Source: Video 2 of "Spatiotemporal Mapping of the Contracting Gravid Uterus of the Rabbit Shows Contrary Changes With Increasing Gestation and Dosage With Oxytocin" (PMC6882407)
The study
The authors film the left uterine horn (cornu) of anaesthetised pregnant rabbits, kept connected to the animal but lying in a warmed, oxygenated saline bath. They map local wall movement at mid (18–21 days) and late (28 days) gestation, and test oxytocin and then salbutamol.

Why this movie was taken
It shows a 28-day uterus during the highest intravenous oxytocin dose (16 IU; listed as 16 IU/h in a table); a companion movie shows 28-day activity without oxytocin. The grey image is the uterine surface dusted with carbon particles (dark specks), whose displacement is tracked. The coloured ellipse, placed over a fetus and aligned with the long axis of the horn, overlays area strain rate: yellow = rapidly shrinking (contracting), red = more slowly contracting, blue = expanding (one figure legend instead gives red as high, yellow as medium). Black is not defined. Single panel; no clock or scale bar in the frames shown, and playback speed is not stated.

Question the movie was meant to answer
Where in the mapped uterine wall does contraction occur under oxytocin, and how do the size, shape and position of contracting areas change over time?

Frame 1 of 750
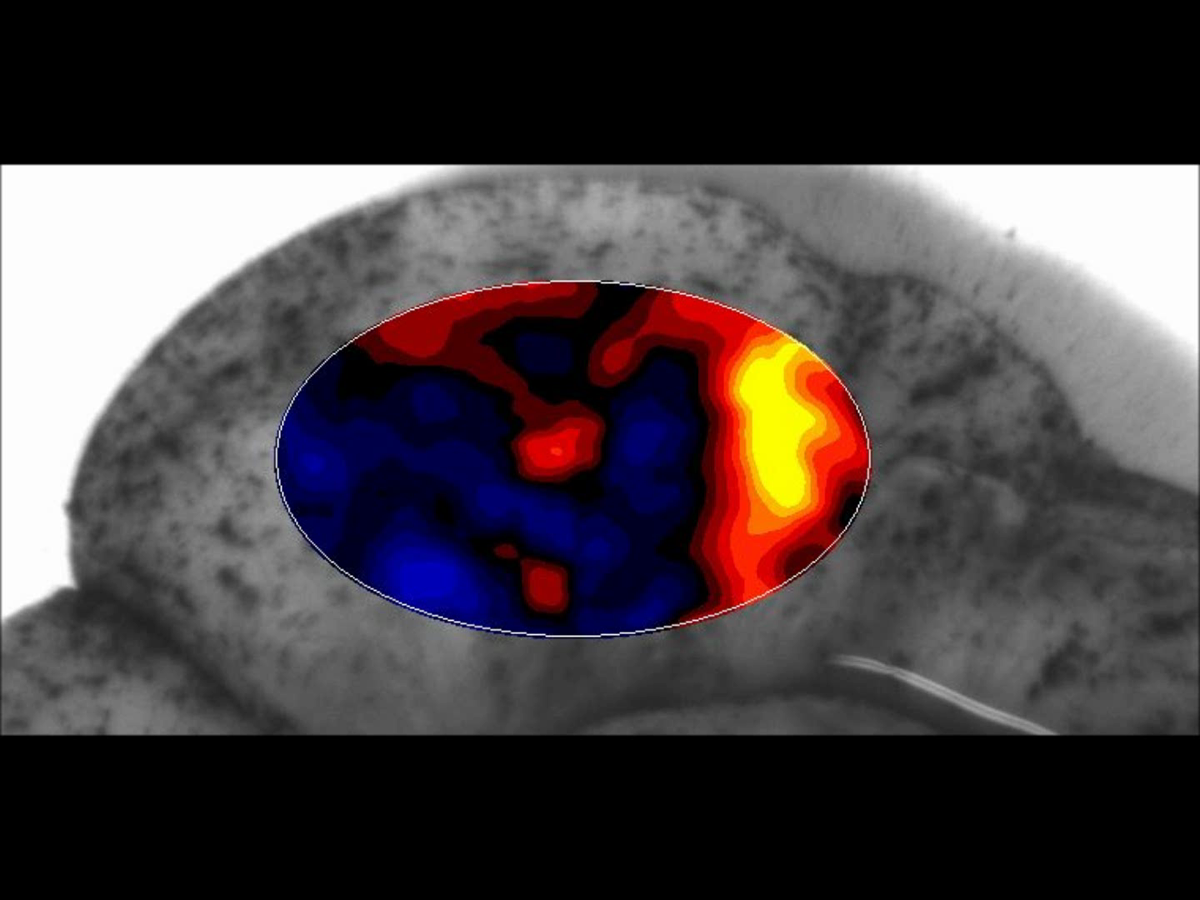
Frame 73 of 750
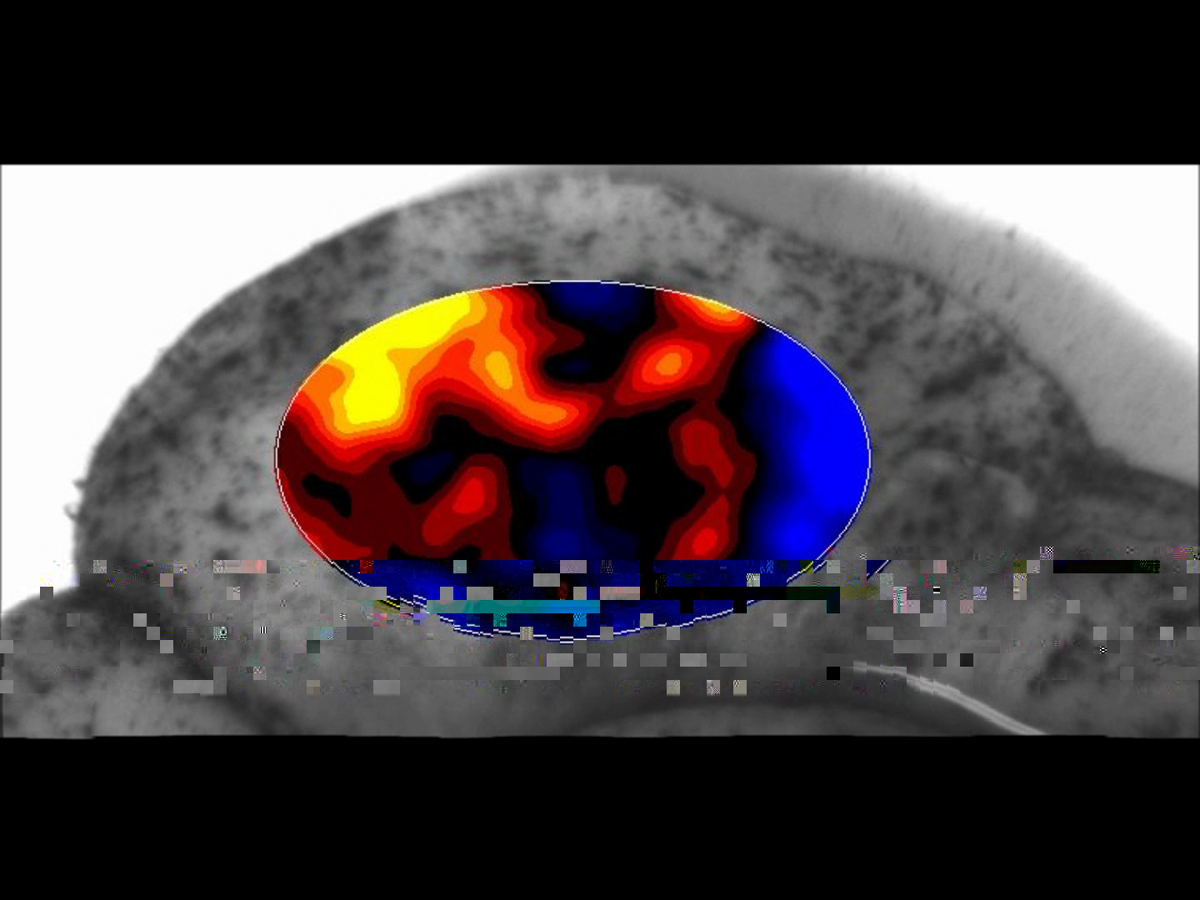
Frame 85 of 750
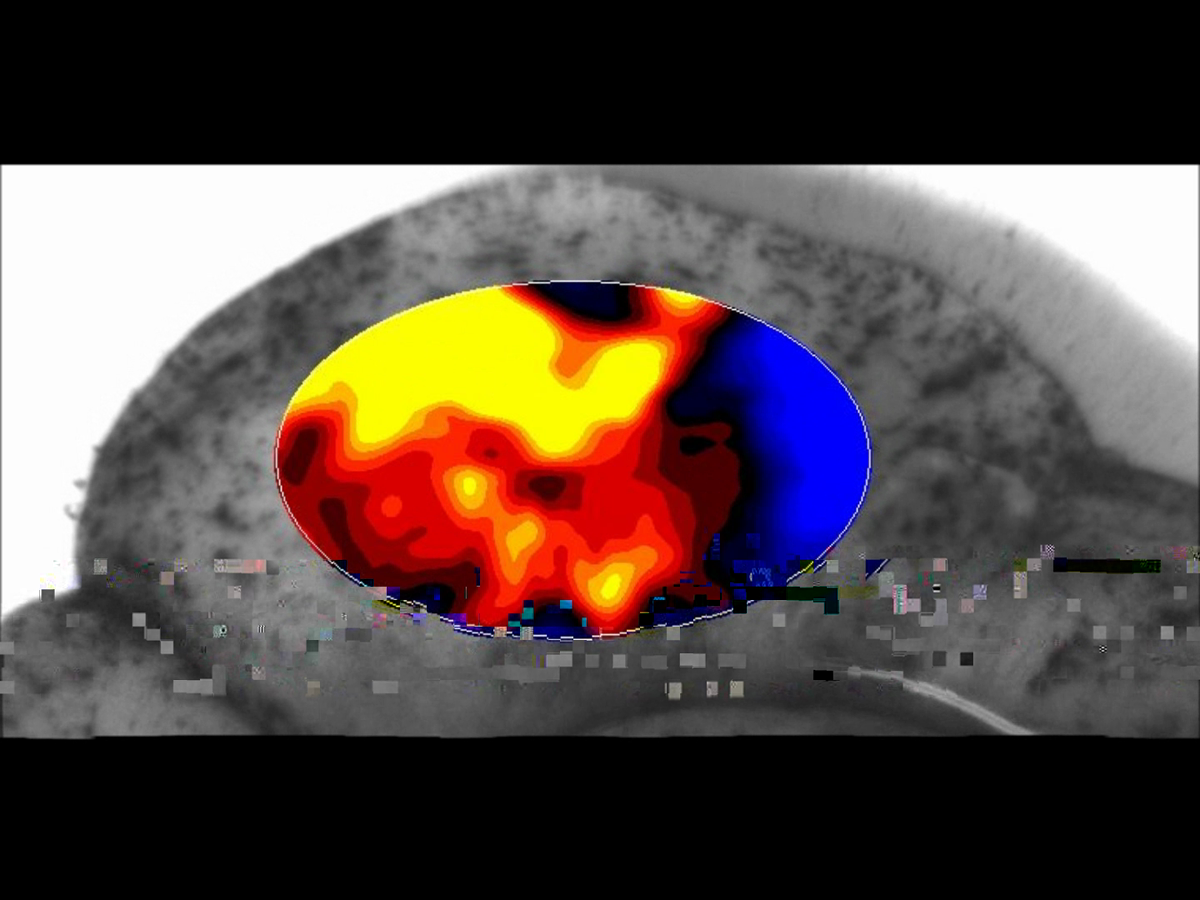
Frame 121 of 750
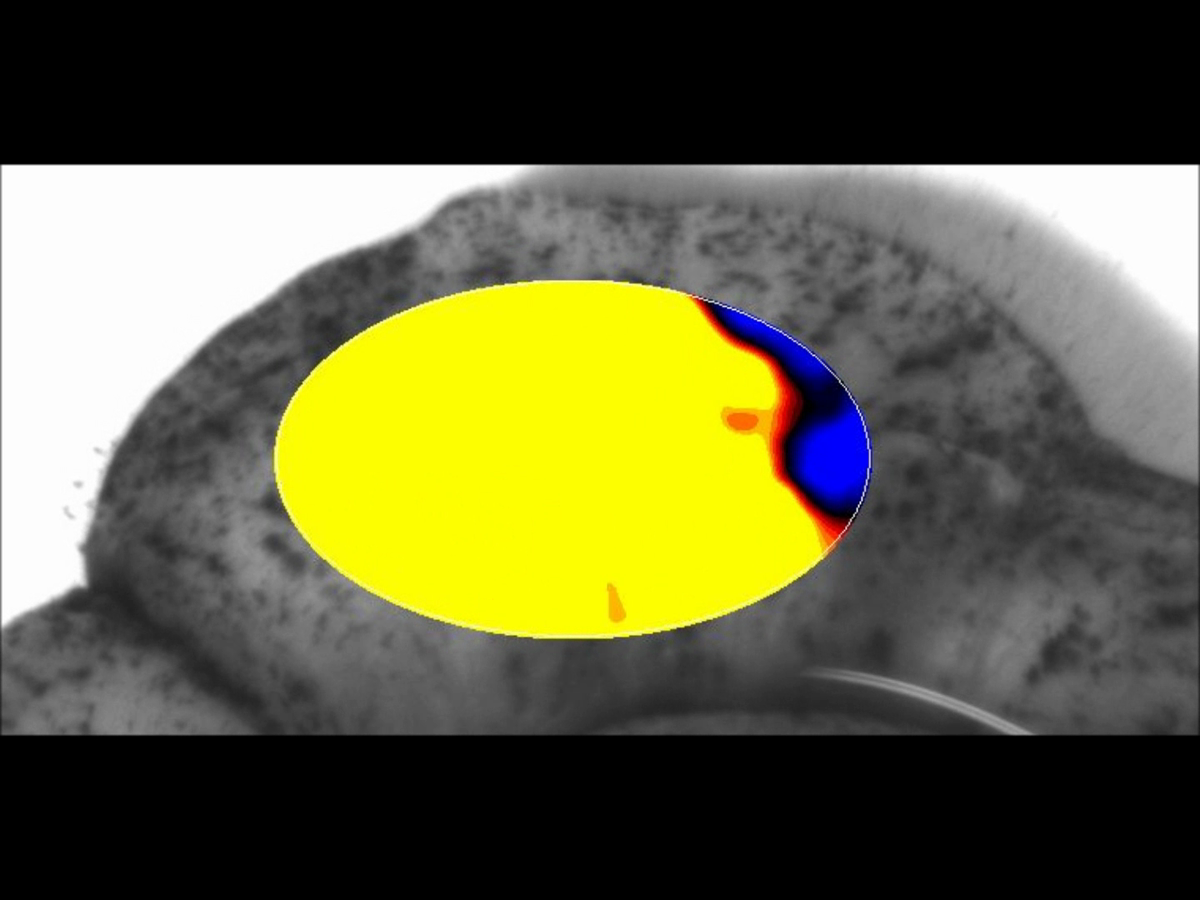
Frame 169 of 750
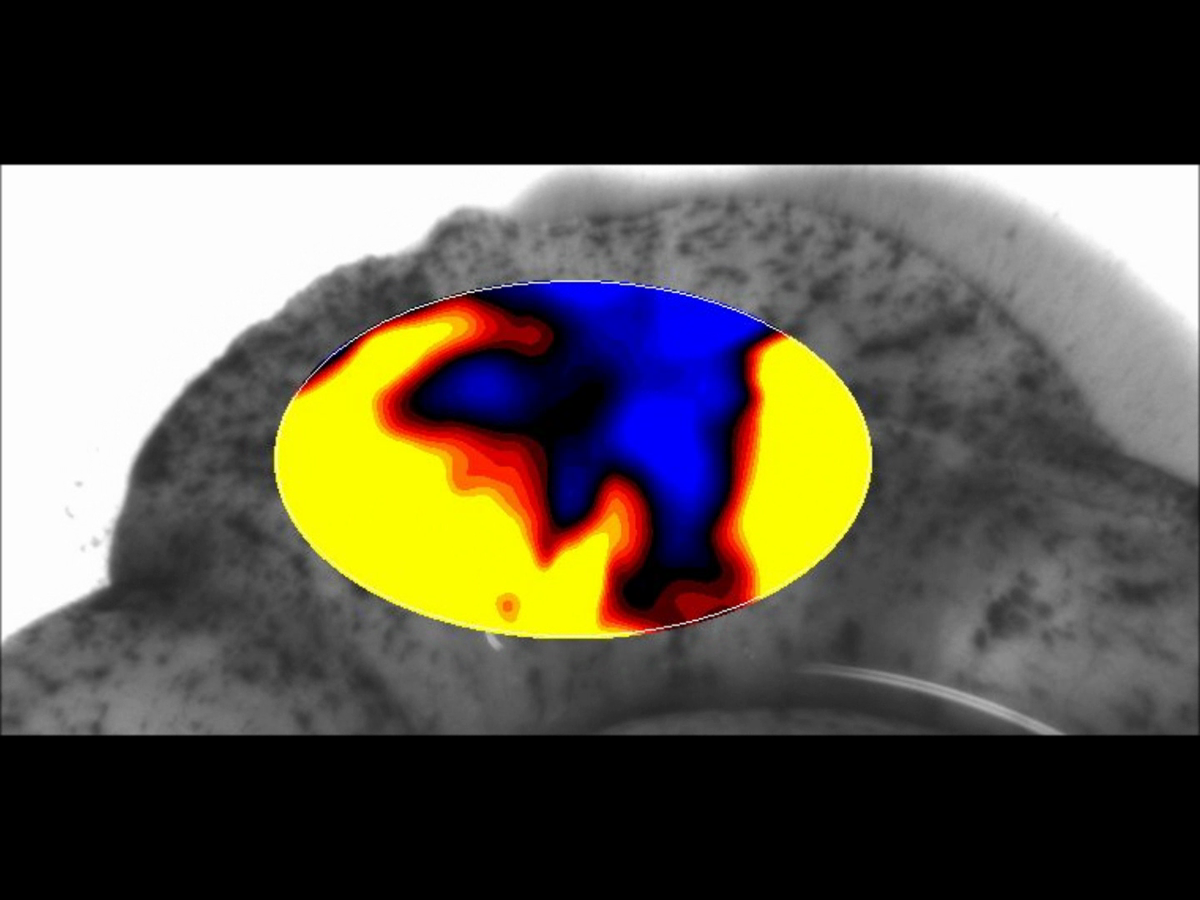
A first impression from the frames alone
One mid-wall spot repeatedly moves opposite to the muscle around it. Seen: a small focus near the same mid-wall place shortens while surrounding wall lengthens (1, 337-383, 723-745). When the wall contracts nearly as a sheet, small spots near that place lengthen or slow instead (149, again 489-493). The notes treat these separately as failed foci and weak points. Inference: one local structure could cause both, such as a fetal part pressing from beneath, a stiffer or differently oriented muscle patch, a placental or vascular attachment, or a locally poor tracking texture. A fixed image position is notable because the wall slides under the map, so an underlying fetal part or tracking fault is as likely as special muscle.

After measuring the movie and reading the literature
Central opposing spots are not one spot
Small spots that briefly move against their surroundings do appear near the middle of this rabbit womb map, but when the sliding wall is followed they fall on several places, and none of 1,879 wall points tested works in opposition to its neighbours over the movie.

Some tests the claim needs could not be run: tracking error beneath the opaque colour map, and ultrasound of what lies underneath. The tests that could be run went against it.

The first reader proposed that one central place in the wall of a late-pregnant rabbit uterus repeatedly works against the muscle around it. The separate spots are real features of the map. A central focus contracts amid still or expanding wall at frames 1, 361-403 and 733-745, and a small patch truly expands inside a contracting sheet at 149. At 489-493 the spots only contract more slowly; at 337 the spot is about zero.

They are not one place. I followed the wall by tracking carbon specks outside the ellipse and interpolating across it. Of 14 measured spots, 4 return to site A, 5 to site B about 4 mm away, 2 to a third place and 3 elsewhere.

Nor is there lasting opposition. With a surround that excludes the spot, 0 of 1,879 wall points is anticorrelated with its neighbours, whether all values, unclipped values or values with whole-map motion removed are used (minimum +0.85, +0.65, +0.50). A planted inverted spot was found at -0.96 by the earlier version of this measure, though a merely silenced one was missed. Video 1, without oxytocin, has 0 of 2,111. Brief reversals of both kinds are common, 388 of 1,879 points, and no more coincident than shifted maps (p=0.23).

What speaks against me is site B. Its sign opposes its surroundings in 14 of 125 maps, in both directions, which is in the top 4% of wall points. These are timing differences: it relaxes early at 145 and contracts early at 343. It leads 2 of 4 switches, is level at one and late at one. Points leading both switches number 24 against 9.4 expected, p=0.10, and B was picked after viewing. Site A has no map of opposed sign by the same rule.

Visible glare does not explain the early central spots, since none appears before about frame 421, but lobes lower left beside glare are doubtful.

All figures were opened. The source paper describes irregular patches everywhere, merging and fragmenting, with no consistent origin, and Figure 7B plots a central hole opening in another contracting sheet; whether it is the same tissue cannot be determined. Local lengthening beside shortening is also known in bladder.

I reject the single opposing spot. The cause of the scattered patches remains untested, and this is one horn of one animal.

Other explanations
1. One wall site (B) that is genuinely early to switch. For: large leads at 2 of 4 switches (relaxation 1, 6 maps; contraction 2, 16 maps by threshold). Against: 0 lead at contraction 1, late (-1 map, 5.9th percentile) at relaxation 2; chosen after looking; double-leading points 24 v 9.4 under shifts, p=0.10, in 4 separate clumps; contraction-2 lead is 99.7th percentile with one surround but only 93.8th with the annulus. About 7%.
2. Tracking or glare fault. For: spots are at smoothing scale; hidden specks; paired yellow/blue lobes near glare look suspect (inferred). Against: no visible glare before about frame 421, while central spots occur at 1, 149, 361-403; they change smoothly over several maps. Sole cause about 8%; contributor about 30%; residuals under the overlay not testable.
3. Fetal part at a fixed camera position. Against: positions spread about 5 mm in the image. Untested without ultrasound. About 3%.
4. Placental/vascular attachment, stiff patch or differently oriented muscle. Against: no sustained inversion, and A and B both reach full scale in both contractions (a check plot). A stiff, merely damped patch would escape the correlation test. About 2%.
5. Video corruption: lower ellipse only, about frames 73-91 in the supplied sheets, not at cited frames.

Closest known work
Nearest: PMC6882407 (source, opened): same movie; randomly distributed patches that merge and fragment, and a central hole in Figure 7B. It does not follow one piece of wall.
PMC6335571 (opened by passages): isolated rat bladder; local elongation beside local shortening, and focal non-propagating contractions. Same kind of local push-pull, different organ.
PMC4199482 (opened by passages): uterine simulation in which contracting regions stretch others and regions differ in threshold; coarser scale.
PMC5900429 (opened by passages): authors' review of area-strain mapping; method only.
Left as new: nothing established; only the unconfirmed hint of an early-switching site B.

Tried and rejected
Image-fixed correlation: all positive. Wall-following with overlapping surround: minimum +0.90, but the surround included the spot and so was biased upward; repeated with an excluding annulus, unclipped values and whole-map motion removed, still no negative point. Shift nulls for both-reversal episodes, p=0.23 and 0.19, and for double leads, p=0.10: not significant. Glare as cause of early central spots: wrong timing. Matching tissue between movies: failed, not used. Limits: 13% of values clipped yellow and 16% blue; wall motion interpolated from outside the ellipse; one animal, two large contractions; a damped spot is invisible to the correlation test.

